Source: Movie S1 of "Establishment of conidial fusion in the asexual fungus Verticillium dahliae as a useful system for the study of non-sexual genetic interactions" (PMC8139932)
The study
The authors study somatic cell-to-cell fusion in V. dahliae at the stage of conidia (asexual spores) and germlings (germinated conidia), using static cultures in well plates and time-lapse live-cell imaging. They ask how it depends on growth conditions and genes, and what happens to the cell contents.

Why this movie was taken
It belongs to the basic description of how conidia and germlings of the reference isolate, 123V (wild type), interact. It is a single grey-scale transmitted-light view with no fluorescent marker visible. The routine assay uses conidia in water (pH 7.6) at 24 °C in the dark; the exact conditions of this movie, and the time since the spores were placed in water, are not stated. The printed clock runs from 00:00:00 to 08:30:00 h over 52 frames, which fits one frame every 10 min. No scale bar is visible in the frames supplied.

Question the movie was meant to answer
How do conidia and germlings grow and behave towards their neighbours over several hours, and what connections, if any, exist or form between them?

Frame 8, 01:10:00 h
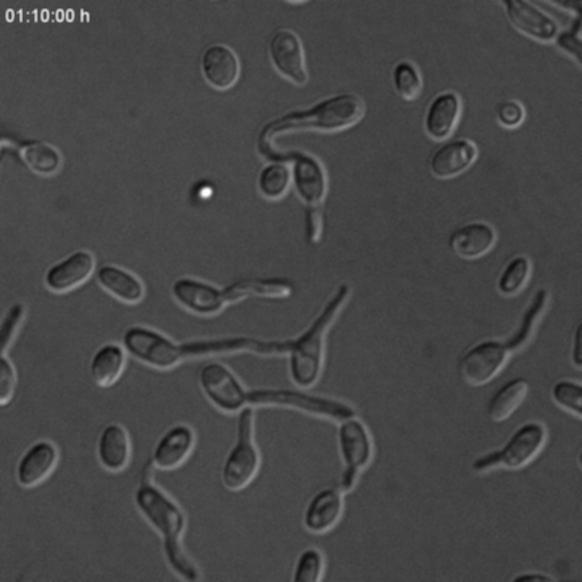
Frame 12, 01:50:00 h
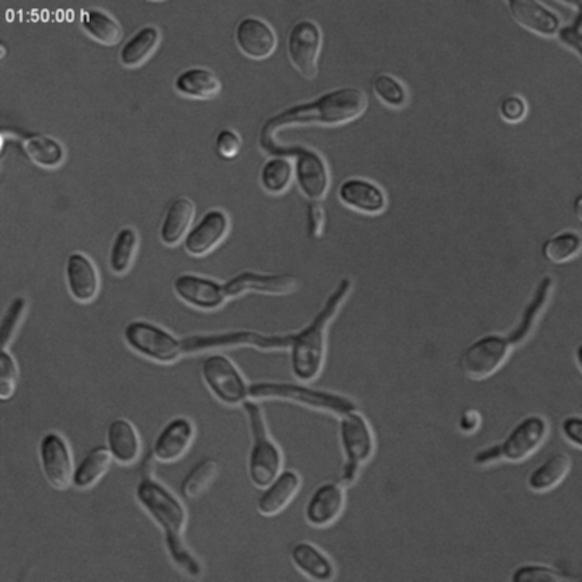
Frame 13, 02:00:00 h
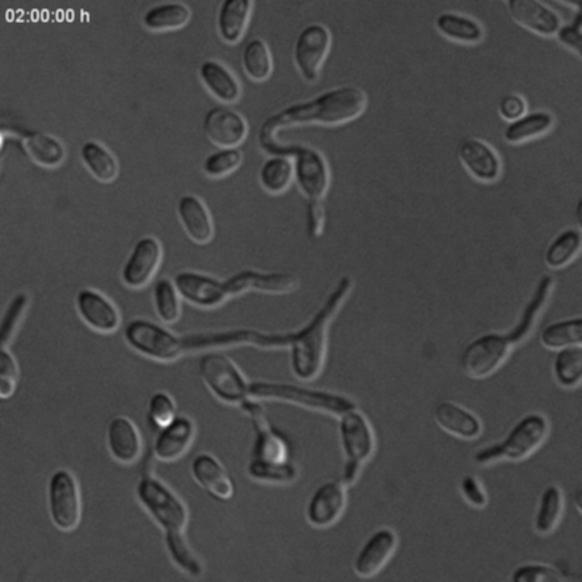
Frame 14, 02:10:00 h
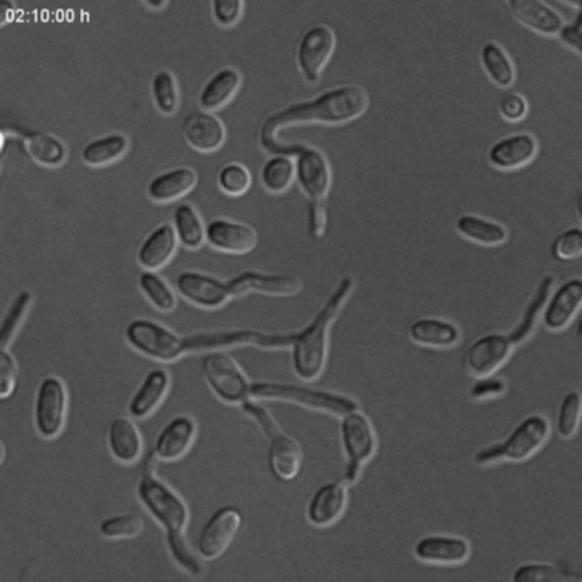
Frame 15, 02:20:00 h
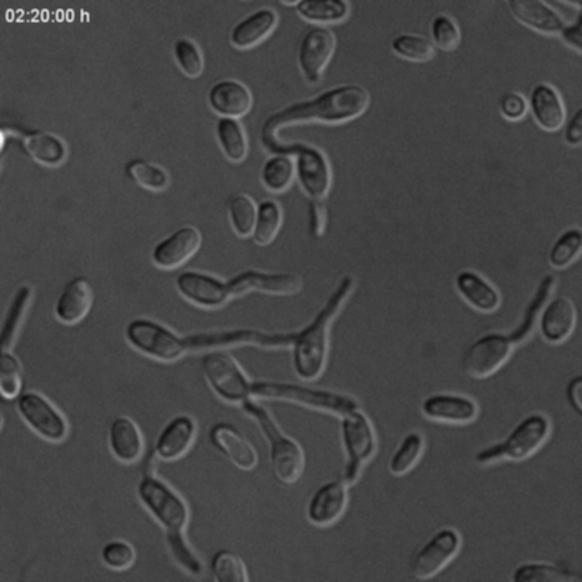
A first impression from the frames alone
Bridges lengthen after the partners touch and push them apart. The frames show the same order repeatedly: cells touch or nearly touch, a thin link appears, the link lengthens for about 20-40 min, and the partners end farther apart (lower left frames 5-8, bent pair 27-29, chain 33-37, teardrop 46-50, chain to long tube 48-50). In Neurospora and similar fungi, tip growth normally stops at contact, when wall remodelling and fusion begin. New wall inserted after adhesion would imply that one partner keeps a polarised site active against the other, or that both build a shared collar. Its short, self-limiting duration suggests a defined step, perhaps ended by fusion itself. Which cell adds wall, and whether the walls have opened, is not visible.

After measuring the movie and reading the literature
Fusing fungal spores push each other apart
In four of five joining pairs of Verticillium spores and germlings in this movie, a growing link moved the partners apart over roughly 20-50 minutes, a behaviour already described for Fusarium.

First, what could not be tested: no wall label, no cytoplasm marker in this movie, no z-stack and no fusion mutant is available, and frames are 10 min apart. Which cell builds the link, and what stops it, are therefore unknown. The one marked junction, in Movie S5, showed almost no lengthening in the roughly 20 min before its cytoplasm mixed, which speaks against a general rule that links lengthen until fusion ends the process.

What is seen: in 4 of 5 named junctions the partners end farther apart as a link grows. I used distances between tracked cell centres, which cancel stage drift. Unlinked pairs vary by about 1 px, 3.6 px at most. The steps are +15 px (lower-left germling and conidium), +13 px (teardrop and bent pair), +10 px (chain and neighbouring tube) and +5 px (within the chain), each over about 20-50 min. The last is the weakest and partly relaxes, as does the first. Both partners clearly move outward only in the first; elsewhere mainly one is displaced. The fifth junction leaves the focal plane and does not count.

'After the partners touch' is too broad. Only at the teardrop does a tube tip visibly meet its partner before most of the separation. Elsewhere cell bodies touch or nearly touch, and the chain pair had done so for over five hours before a neck grew.

In the other movies, lengthening after tip contact is visible in 3 of 5: S2, S3 and S4. Centres separate in S2 (+10 px) and S4 (about +12 px between recipient and tip), but approach in S3, where the arch swings one germling round. In S2 and S4 most added length lies between the old tip and the recipient, with tracking caveats in both.

The likeliest account is ordinary fusion-tube or peg growth between close partners that pushes weakly attached cells. The source paper describes the peg and gives 20-30 min from contact to mixing. Its Fig. 3 shows the longer links without comment; Fig. 4a was not opened.

The behaviour is in print: touching Fusarium germlings were pushed apart as fusion tubes grew between them. What remains is a new species, measured displacements, and an unproven hint, from two junctions, that length is added on the recipient's side after contact.

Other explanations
(a) Drift, focus or tilt alone: about 5% for junctions 1-3, 15% for junction 4, 50% for junction 5. Against: distances cancel drift, and necks appear de novo in focus. No z-stacks exist to exclude tilt fully.
(b) Stretch of an already open bridge, or turgor change: about 10%. For: S5 donor-bend 144.8 to 148.0 px after mixing starts. Against: separation begins within one frame of contact in junction 2 and by the next frame in S2, earlier than the paper's 20-30 min to mixing.
(c) All tube extension precedes tip contact: quite possible for junctions 1, 3 and 4 (10 min frames cannot tell). Against as a general account: junction 2, S2 and S4 lengthen after a visible joined tip.
(d) Shared collar built by both: compatible with the best account and not separable.

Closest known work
PMC5937734 (opened), Fusarium oxysporum, S7 Movie: in three instances germlings that first touched were displaced as one or both CATs grew between them, 'resulting in the germlings being pushed apart', with continuity probably reached during displacement. Same phenomenon and explanation. Left as new: the species, tracked displacements, and a hint of where length is added. 
PMC8139932 (source, opened): pegs and 20-30 min from contact to mixing; pushing not described in what was read. 
PMC6455062 (opened) and PMC3271119 (opened): no pushing in the passages found; neither was read in full.

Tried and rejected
Drift and focus as the cause: rejected for junctions 1-4 on distances and controls, less firmly for junction 4. Junction 5: excluded, leaves focus. Movement of both partners as a general claim: narrowed to junction 1. S3 centre distance as support for pushing apart: rejected, it falls. S4 full cell-to-cell rise: replaced by recipient-hook distance because Rneck-Rcell and free-cell-Rcell jump at frame 8 too. chainR-chainB rise (70 to 75 px): unexplained, either a template change or real rotation of the chain. Lengthening ended by fusion: unsupported (S5). Two searches gave no closer paper than the Fusarium one.

